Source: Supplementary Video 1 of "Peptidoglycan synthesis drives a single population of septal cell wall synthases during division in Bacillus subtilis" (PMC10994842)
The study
The authors image single molecules of the divisome transpeptidase PBP2B, an enzyme that helps build the septal cell wall, in live bacteria, and ask how its motion relates to cell wall synthesis and to the cytoskeletal protein FtsZ.

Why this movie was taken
It is an example of the untreated condition. One division septum is shown in a cell (strain SH147: HT–PBP2B, GFP–FtsZ, Δhag) held upright in an agarose micro-hole, so the whole division ring lies in one imaging plane, seen end-on. Rich medium, 30 °C, 100 µM IPTG and 0.075% xylose. HaloTag–PBP2B is sparsely labelled with JFX554 ligand (250 pM), so that single molecules can be seen as bright spots. Greyscale, single panel, 561 nm excitation, ring-HiLO illumination; GFP–FtsZ, used to find septa, is not in this 561 nm recording. Exposure 500 ms, one frame per second, 149 frames; printed clock 00:00 to 02:28 (min:s). Scale bar 1 µm.

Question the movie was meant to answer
How, if at all, do individual PBP2B molecules move at the septum over time?

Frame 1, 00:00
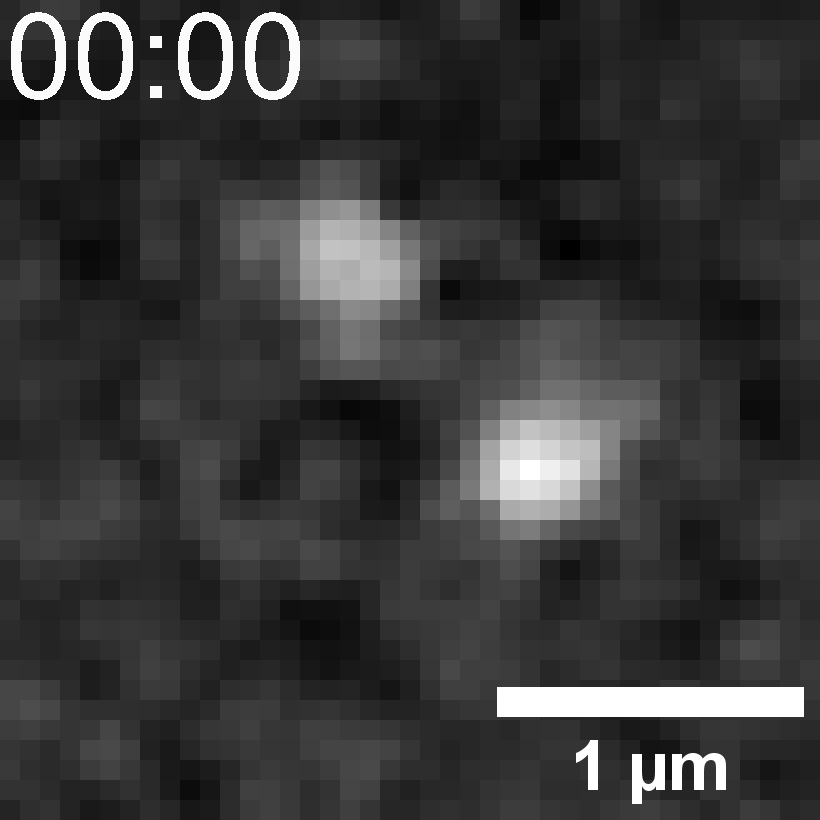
At the division site, this *B. subtilis* cell builds a cross-wall inward from its side wall. FtsZ filaments treadmill around the inner membrane face and help organise the divisome, while membrane-anchored PBP2B reaches outside the membrane with its transpeptidase domain, crosslinking peptidoglycan strands thought to be polymerised by its partner FtsW. Because the cell stands upright, a molecule travelling around the septum would trace an arc in this plane. The experiment asks whether individual PBP2B molecules stay put, diffuse or move directionally. Directional motion could be coupled to treadmilling FtsZ, driven by wall synthesis, or both; following the enzyme alone in untreated cells cannot separate these.

Now, two compact HaloTag–PBP2B signals, about 0.9–1 µm apart, stand out from the background. That spacing is close to a cell's width, so they probably sit on well-separated, perhaps opposite, parts of a septum that has not constricted far, though the ring itself is unlabelled here. Each stayed localised during the 500 ms exposure, which argues against fast membrane diffusion and fits molecules held in divisome complexes. The stronger signal could contain more than one labelled molecule or lie in better focus. Most PBP2B is probably dark because labelling is sparse, and one frame cannot reveal motion.

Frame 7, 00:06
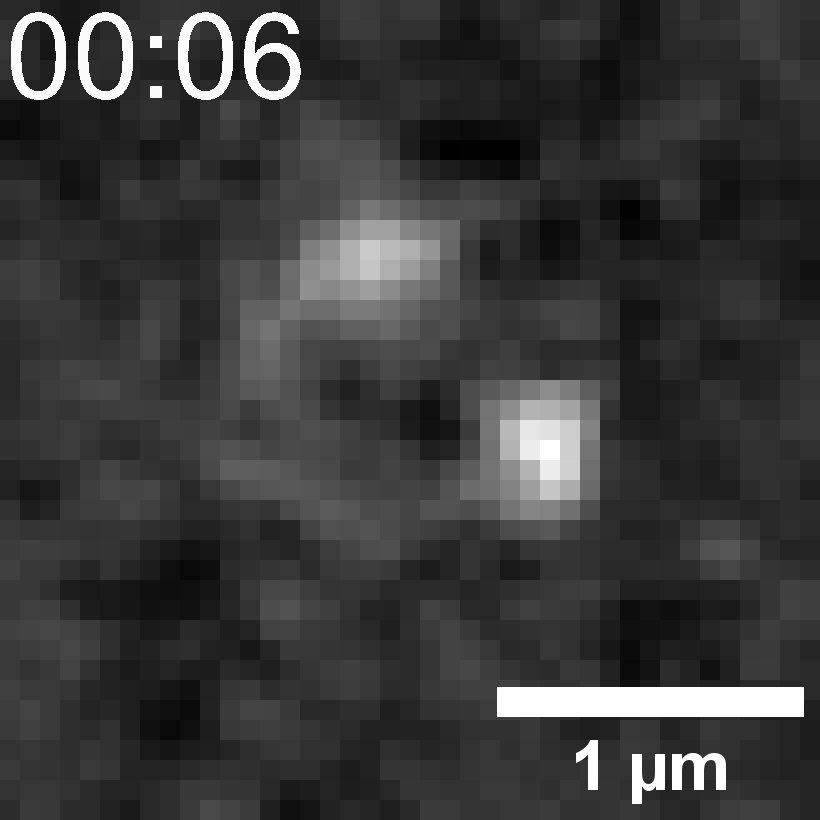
Both PBP2B molecules remain held at the septum, with no clear run around it. Each signal stays compact: the weaker one ends about 65 nm from where it began and the stronger one about 40 nm. The weaker one also changes shape between frames. These shifts are about one camera pixel or less, so slow travel of roughly 10 nm/s, localisation error and slight cell drift all remain possible.

FtsZ treadmilling in *B. subtilis* has a median speed of about 27–28 nm/s in mature and constricting rings in other work (PMC8079713), which would carry a coupled enzyme 150 nm or more in this time. Neither molecule went that far, so sustained transport at that speed looks unlikely here. Slow wall synthesis or a paused, immobile complex would fit better, but six seconds cannot separate them.

A faint, intermittent arc beside the weaker signal may be blurred or out-of-focus PBP2B tracing the septum. If so, the two bright molecules are well apart on it but not quite opposite.

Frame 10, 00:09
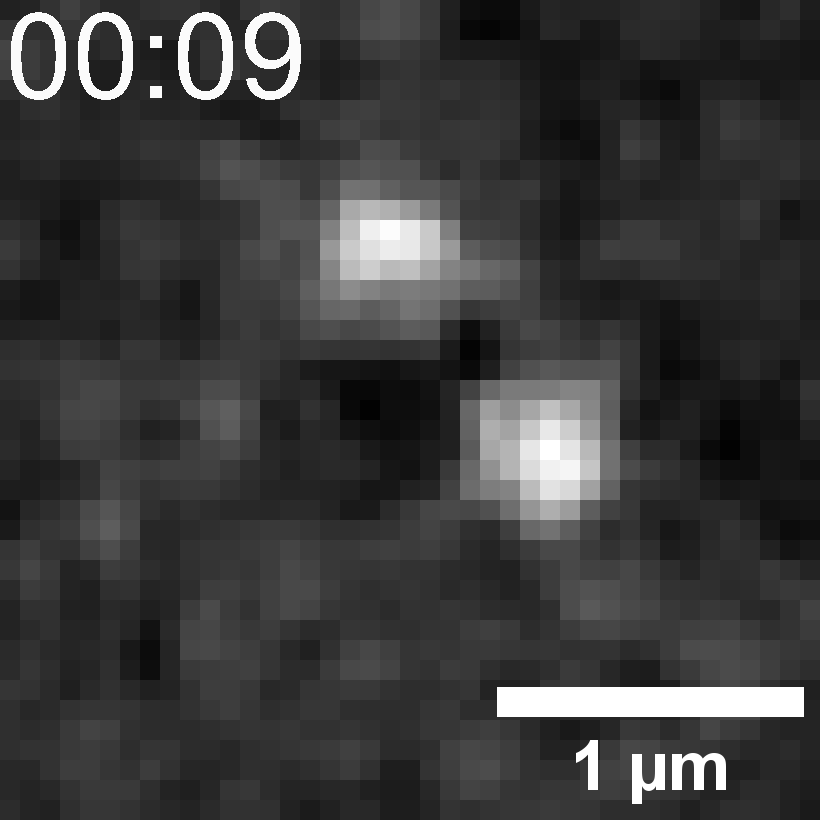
One PBP2B molecule has probably begun to travel along the septum while the other stays held. The initially weaker one becomes brighter and more compact and shifts a further 80–95 nm by 00:09, which puts it about 140 nm from where it started, or roughly 15 nm/s on average. Part of the latest shift may come from losing the dim extension beside it, so a few more seconds are needed to be sure of directional motion.

The initially stronger one ends within a few tens of nanometres of its 00:06 position, which favours a stationary or very slow complex. Its signal dims and spreads at 00:08, then recovers, so this was probably fluorophore or focus fluctuation rather than the enzyme being released. Because it did not shift with the other, simple drift of the whole cell is an unlikely cause of the movement.

The faint arc thins and is gone by 00:09. A fixed, out-of-focus septum would not vanish like this; a dim or diffusing PBP2B molecule blurred along the membrane is possible, but noise remains a rival explanation.

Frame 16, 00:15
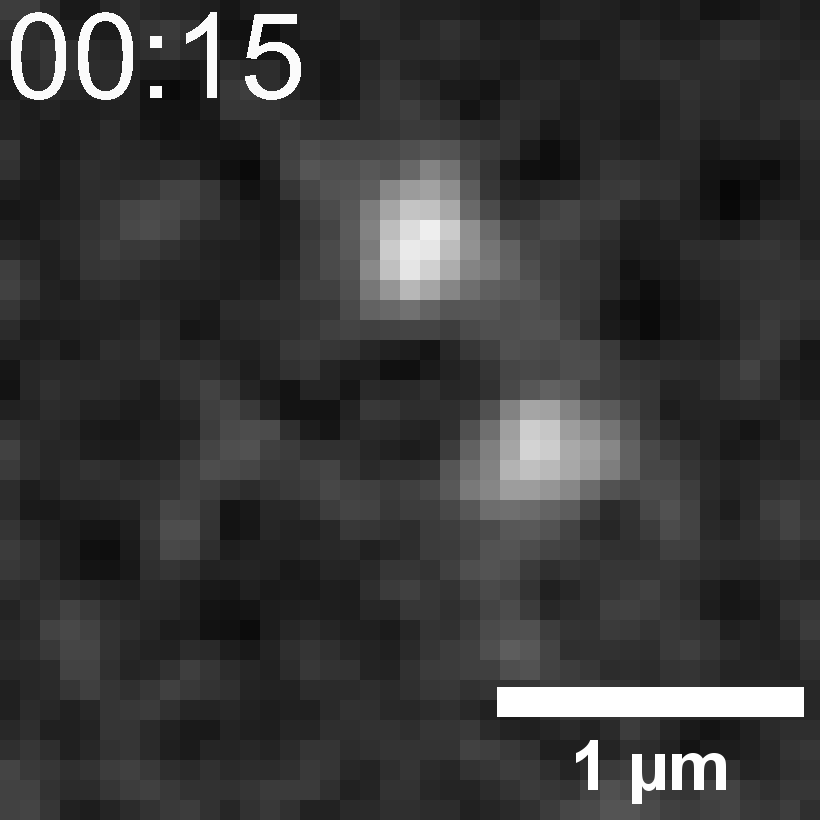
One PBP2B molecule keeps travelling along the septum while the other stays put, so the two no longer behave alike. The brighter one at 00:15 advances another 110 nm from its 00:09 position, or just under 20 nm/s, and is now about 250 nm along the septum from where it began. Its companion returns to within about a pixel of its start and dims, probably through fluorophore or focus fluctuation. The gap between them shrinks by about 60–70 nm, which whole-cell drift or rotation alone would not explain, though changing spot shape could contribute.

Septal synthases in other bacteria move at about 9 nm/s (*E. coli*, PMC9525312) to 15–16 nm/s (*S. aureus*, PMC10994846) when driven by wall synthesis, and that could explain this travel. The speed is also close to slow FtsZ treadmilling, so the driver stays open. The stationary molecule could be paused or in an inactive complex.

A dim bridge appears between them at 00:11 and 00:15, perhaps blurred, diffusing PBP2B or merely overlapping light and noise.

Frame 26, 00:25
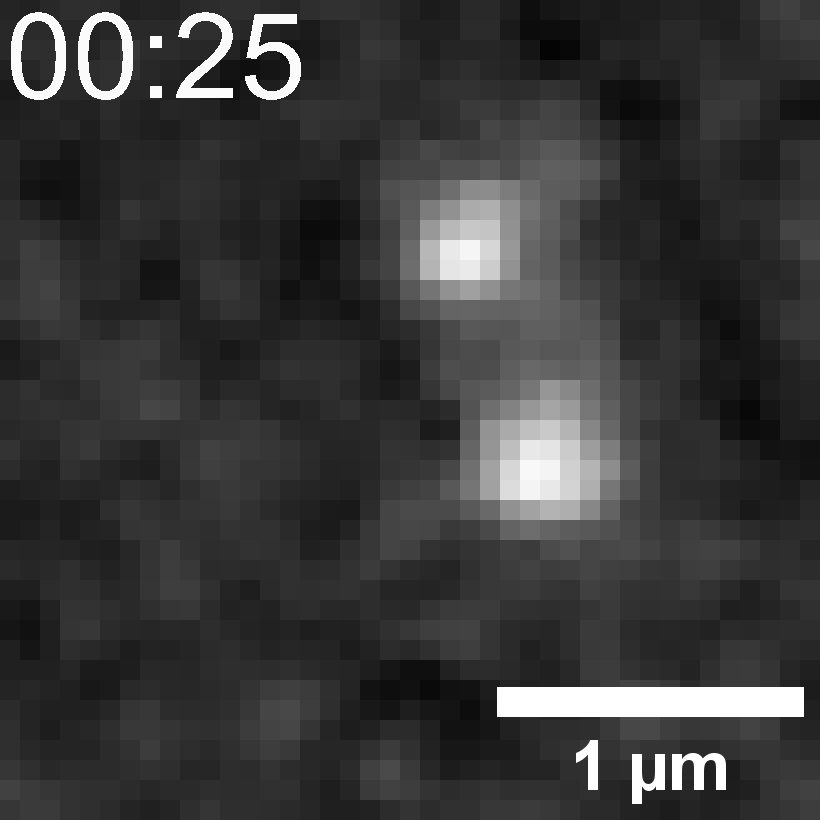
One PBP2B molecule keeps travelling in a persistent direction while the other stays held in place, which strengthens the case for directional motion. The mover advances about 175 nm in 10 s, roughly 17 nm/s, the same pace as before. The apparent pause around 00:20–00:22 is no larger than the scatter in its position, so it need not be a real stop. Its companion wavers by only about a pixel, with no sustained progress. Cell drift, or rotation about the septum's centre, should have moved both.

Diffusion would probably reverse more often, so the mover is probably pulled along by a processive process. Strand insertion by an active synthase complex fits this pace, but coupling to slow FtsZ treadmilling remains possible. The held molecule may be paused, lacking substrate or outside an active complex; its continued signal shows only that it remains localised.

The dim bridge is absent at 00:20–00:23 and back at 00:25, so it is more likely transient, blurred PBP2B or noise than a stable structure.

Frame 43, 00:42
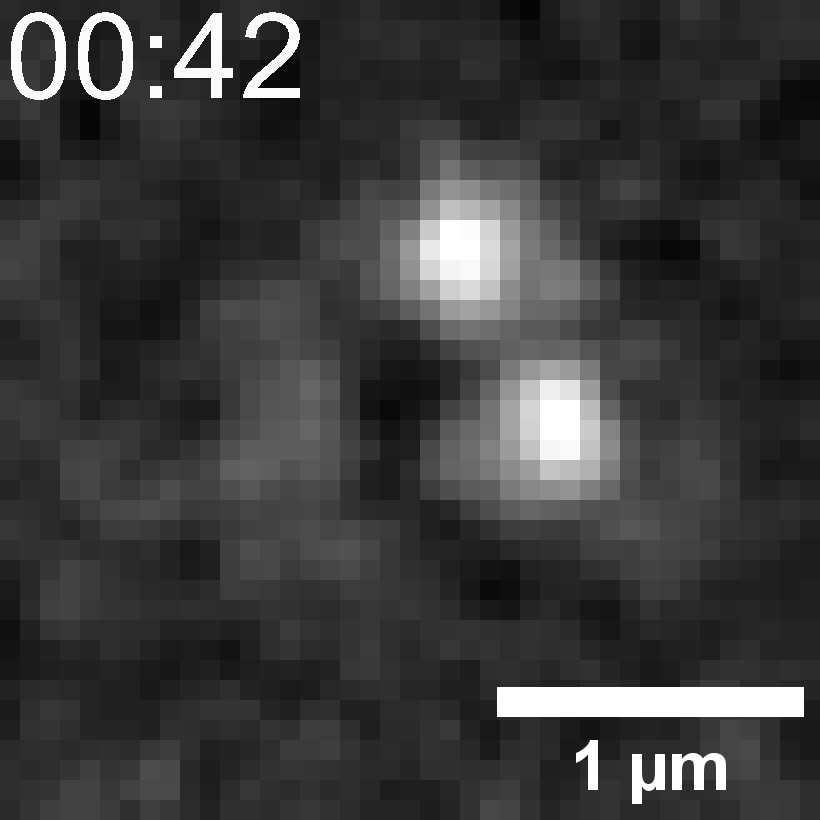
The travelling PBP2B molecule stops, and its companion makes a move instead. The traveller slows after 00:25, gaining only about 40 nm more by 00:36, then slips back a little, so at 00:42 it is within about 30 nm of its 00:25 position. Its companion, held in place until about 00:34, shifts about 110 nm toward it by 00:42, or roughly 14 nm/s. The gap between them closes by about 90 nm, mostly through the companion's movement. In these last seconds both shift in the same sense around the septum, the companion by nearly twice as much, so a slight rotation of the cell could explain part of its move but not all.

The first molecule's long run therefore ended without the enzyme leaving the septum. It may have completed a strand, run short of lipid II, met an obstacle in the wall or lost its hold on an FtsZ filament. The companion's start after half a minute of rest shows that a held molecule is not necessarily inactive for good. Its pace fits wall synthesis, but slow FtsZ treadmilling is not excluded.

The temporary dimming of each molecule did not end its track, so neither had bleached. A faint patch on an otherwise empty part of the septum at 00:42 may be blurred PBP2B or noise.

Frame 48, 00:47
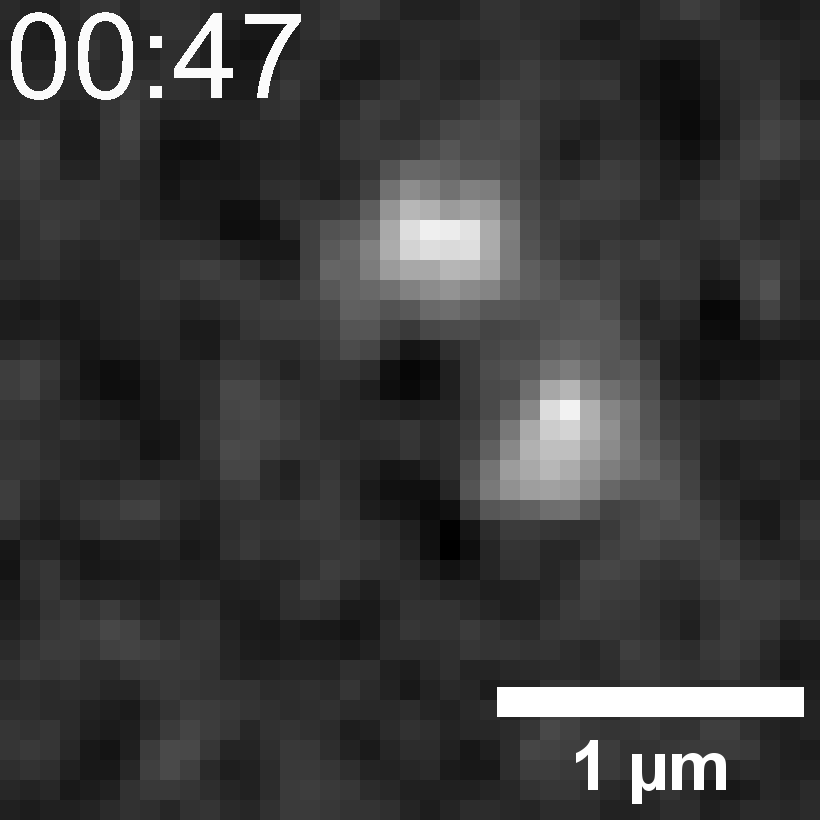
The travelling PBP2B molecule has turned round. After stalling from about 00:27, it heads back along the stretch of septum it had just covered, moving about 90 nm between 00:42 and 00:47, and now lies 120–150 nm short of its farthest point. Its companion holds its place to within about a pixel while its signal dims and spreads. Their separation therefore grows by about 100 nm instead of shrinking.

Whole-cell drift or rotation cannot change the separation. The broadened signals make single positions less certain, but the backward movement is several times larger than the usual scatter. A synthase complex might finish one strand and begin another in the opposite direction, or the enzyme might switch to an FtsZ filament treadmilling the other way. In *S. aureus*, single FtsW and PBP1 molecules also switch between clockwise and counter-clockwise travel (PMC10994846), so a turn need not mean release. How long it will keep this direction cannot be told from five seconds.

The faint patch on the septum largely fades after 00:42, which favours blurred, transient PBP2B or noise over a stable pool.

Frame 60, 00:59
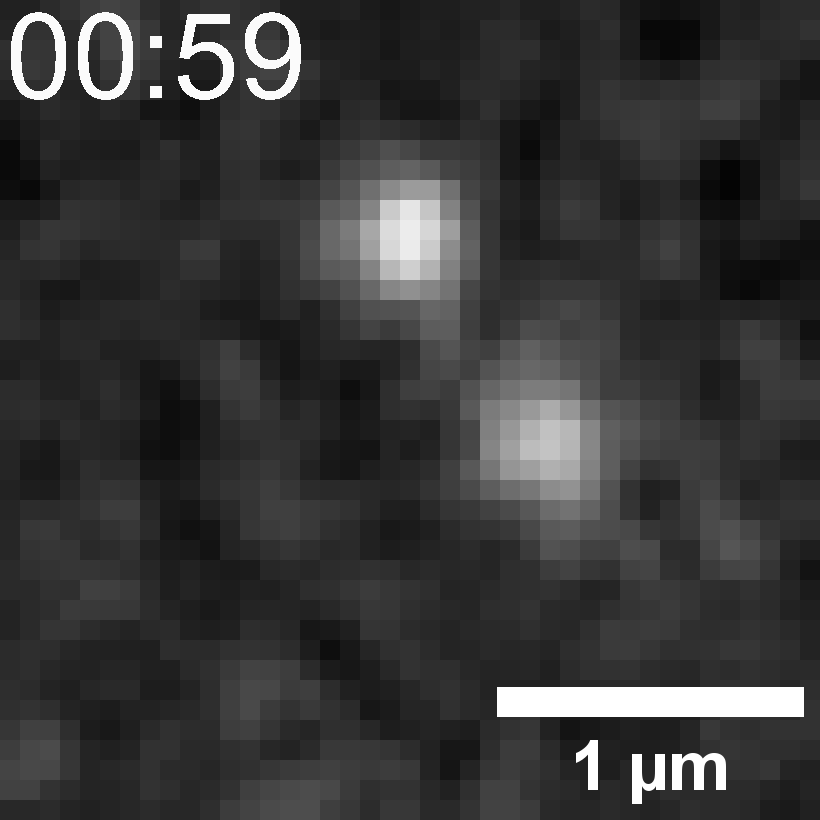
One PBP2B molecule keeps going in its new, reversed direction while the other stays held at the septum, so the turn by 00:47 was a lasting reversal and not a wobble. The molecule that is brighter at both ends of the interval retraces another 110–140 nm of its earlier path, about 10–12 nm/s. Small irregularities, including an apparent back-step near 00:57, hardly exceed the scatter in its position. Its companion brightens at 00:53 and dims again, but wavers by only about a pixel with no sustained travel, which argues against whole-cell drift.

The path runs obliquely away from the companion, so their gap widens by only about 50 nm; separation alone understates movement along a curved septum. The return is somewhat slower than the outward run. A PBP2B–FtsW complex inserting strands in the opposite direction would fit this pace. It lies well below the usual FtsZ treadmilling speed, though transport that repeatedly stalls would look similar. Neither signal has been lost to bleaching or release.

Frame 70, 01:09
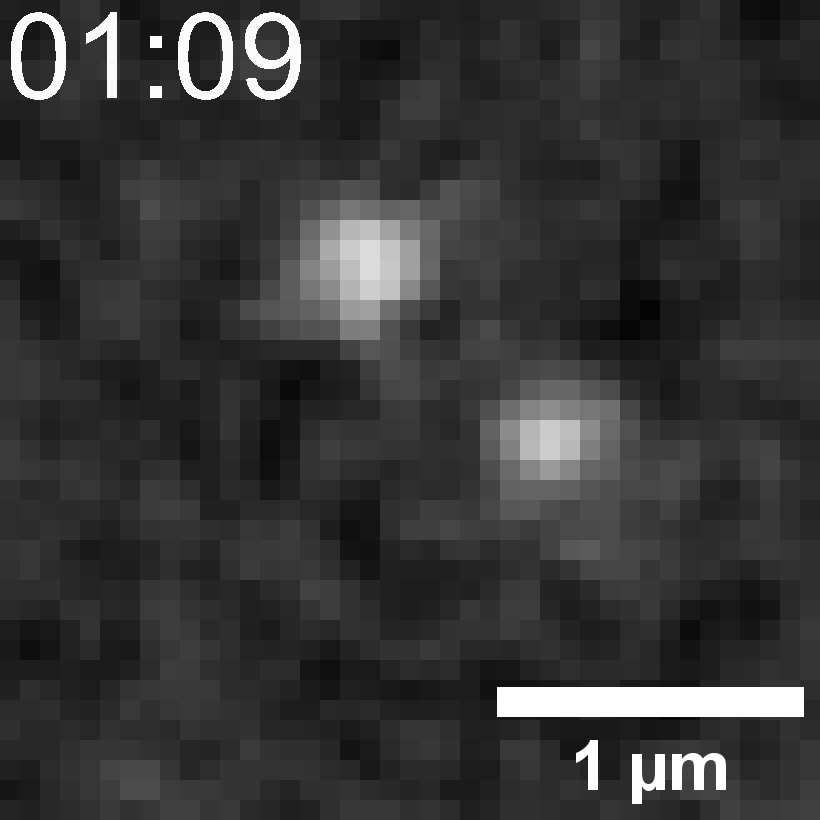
One PBP2B molecule keeps travelling while its companion stays held at the septum, so the backward progress seen up to 00:59 has continued. The mover, still the brighter of the two, covers about 160 nm in 10 s (roughly 16 nm/s), with no pause that stands out from the scatter in its position. It is now close to where it was at 00:00, having gone out along the septum and come back. The companion strays by slightly more than a pixel at 01:01–01:02 but returns to within about 20 nm of its start.

This run lies nearly across the line joining the molecules, so their gap hardly changes; movement along a curved septum could do this. Rotation about the septum's centre should have carried both along.

Holding one direction for more than 20 s favours a processive complex over diffusion. The pace suits PBP2B–FtsW inserting strands, but slow FtsZ coupling remains open. The companion's quiet spell suggests that neighbouring complexes differ in activity, though a longer stall would look the same.

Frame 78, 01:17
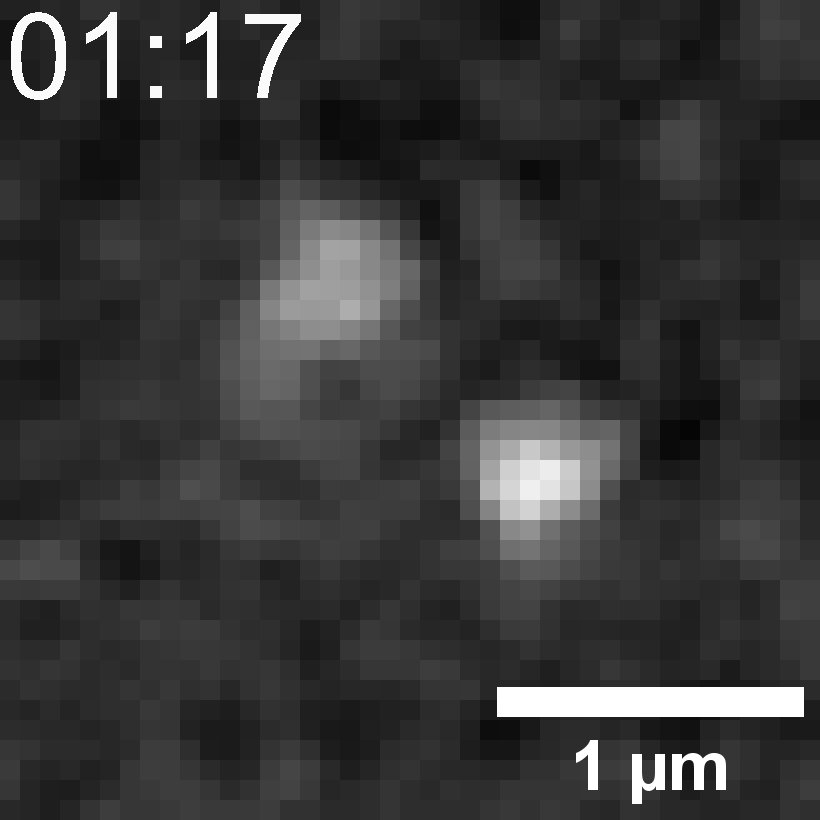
The companion PBP2B molecule makes another short move while the long-distance traveller carries on. The companion leaves the place it had held since about 00:44 and shifts roughly 100 nm, most of it around 01:09–01:14, ending near where it began the movie; this undoes its earlier shift before 00:42. Its signal is dim and spread at 01:13, so its exact timing is uncertain. The traveller advances only about a pixel by 01:14, then about 120 nm more while dimming and spreading, so this last displacement is less certain. It has now gone past its starting point.

Both go in broadly the same straight-line direction, so cell drift could contribute, but their different timing makes drift alone a poor explanation. Because they sit on separate parts of the septum, parallel shifts mean opposite senses around it, which rotation of the cell could not produce.

Opposed travel would fit independent PBP2B–FtsW complexes, each inserting strands and stalling on its own schedule; FtsZ filaments treadmilling in opposite senses could also do it. The faint extension beside the spreading signal at 01:17 may be blurred PBP2B or noise.

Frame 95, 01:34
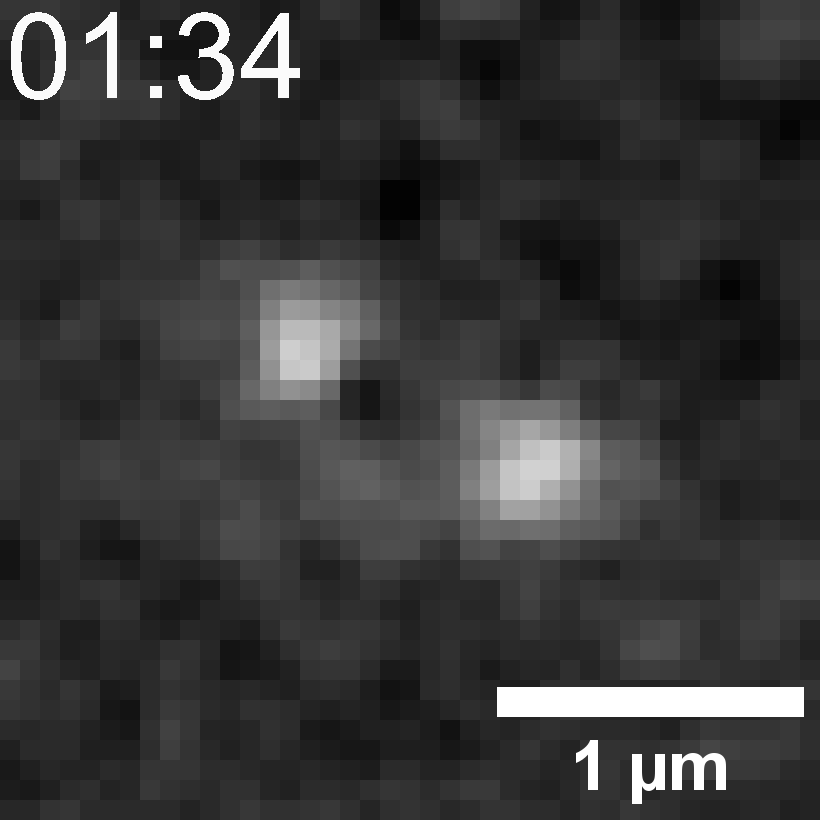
One PBP2B molecule keeps travelling in its reversed direction while its companion, after the short move that ended by 01:17, is held again. The companion ends about 30 nm from its 01:17 position, so its movements come in brief episodes. The traveller, spread and dim at 01:17, becomes compact again and progresses about 160 nm from 01:20 to 01:34. It creeps by less than a pixel until 01:26, then covers about 120 nm in 8 s, roughly 15 nm/s. Its path bends as it goes, as expected for an enzyme following the curve of the septum.

Because its companion stays put, neither cell drift nor rotation about the septum's centre explains this run. A slower phase followed by a faster one in the same direction would fit a PBP2B–FtsW complex inserting strands with interruptions; slow FtsZ coupling remains possible. The mover's elongated signal at 01:26 makes the timing of its speed-up uncertain. Both molecules remain localised, so the earlier dimming was neither release nor bleaching.

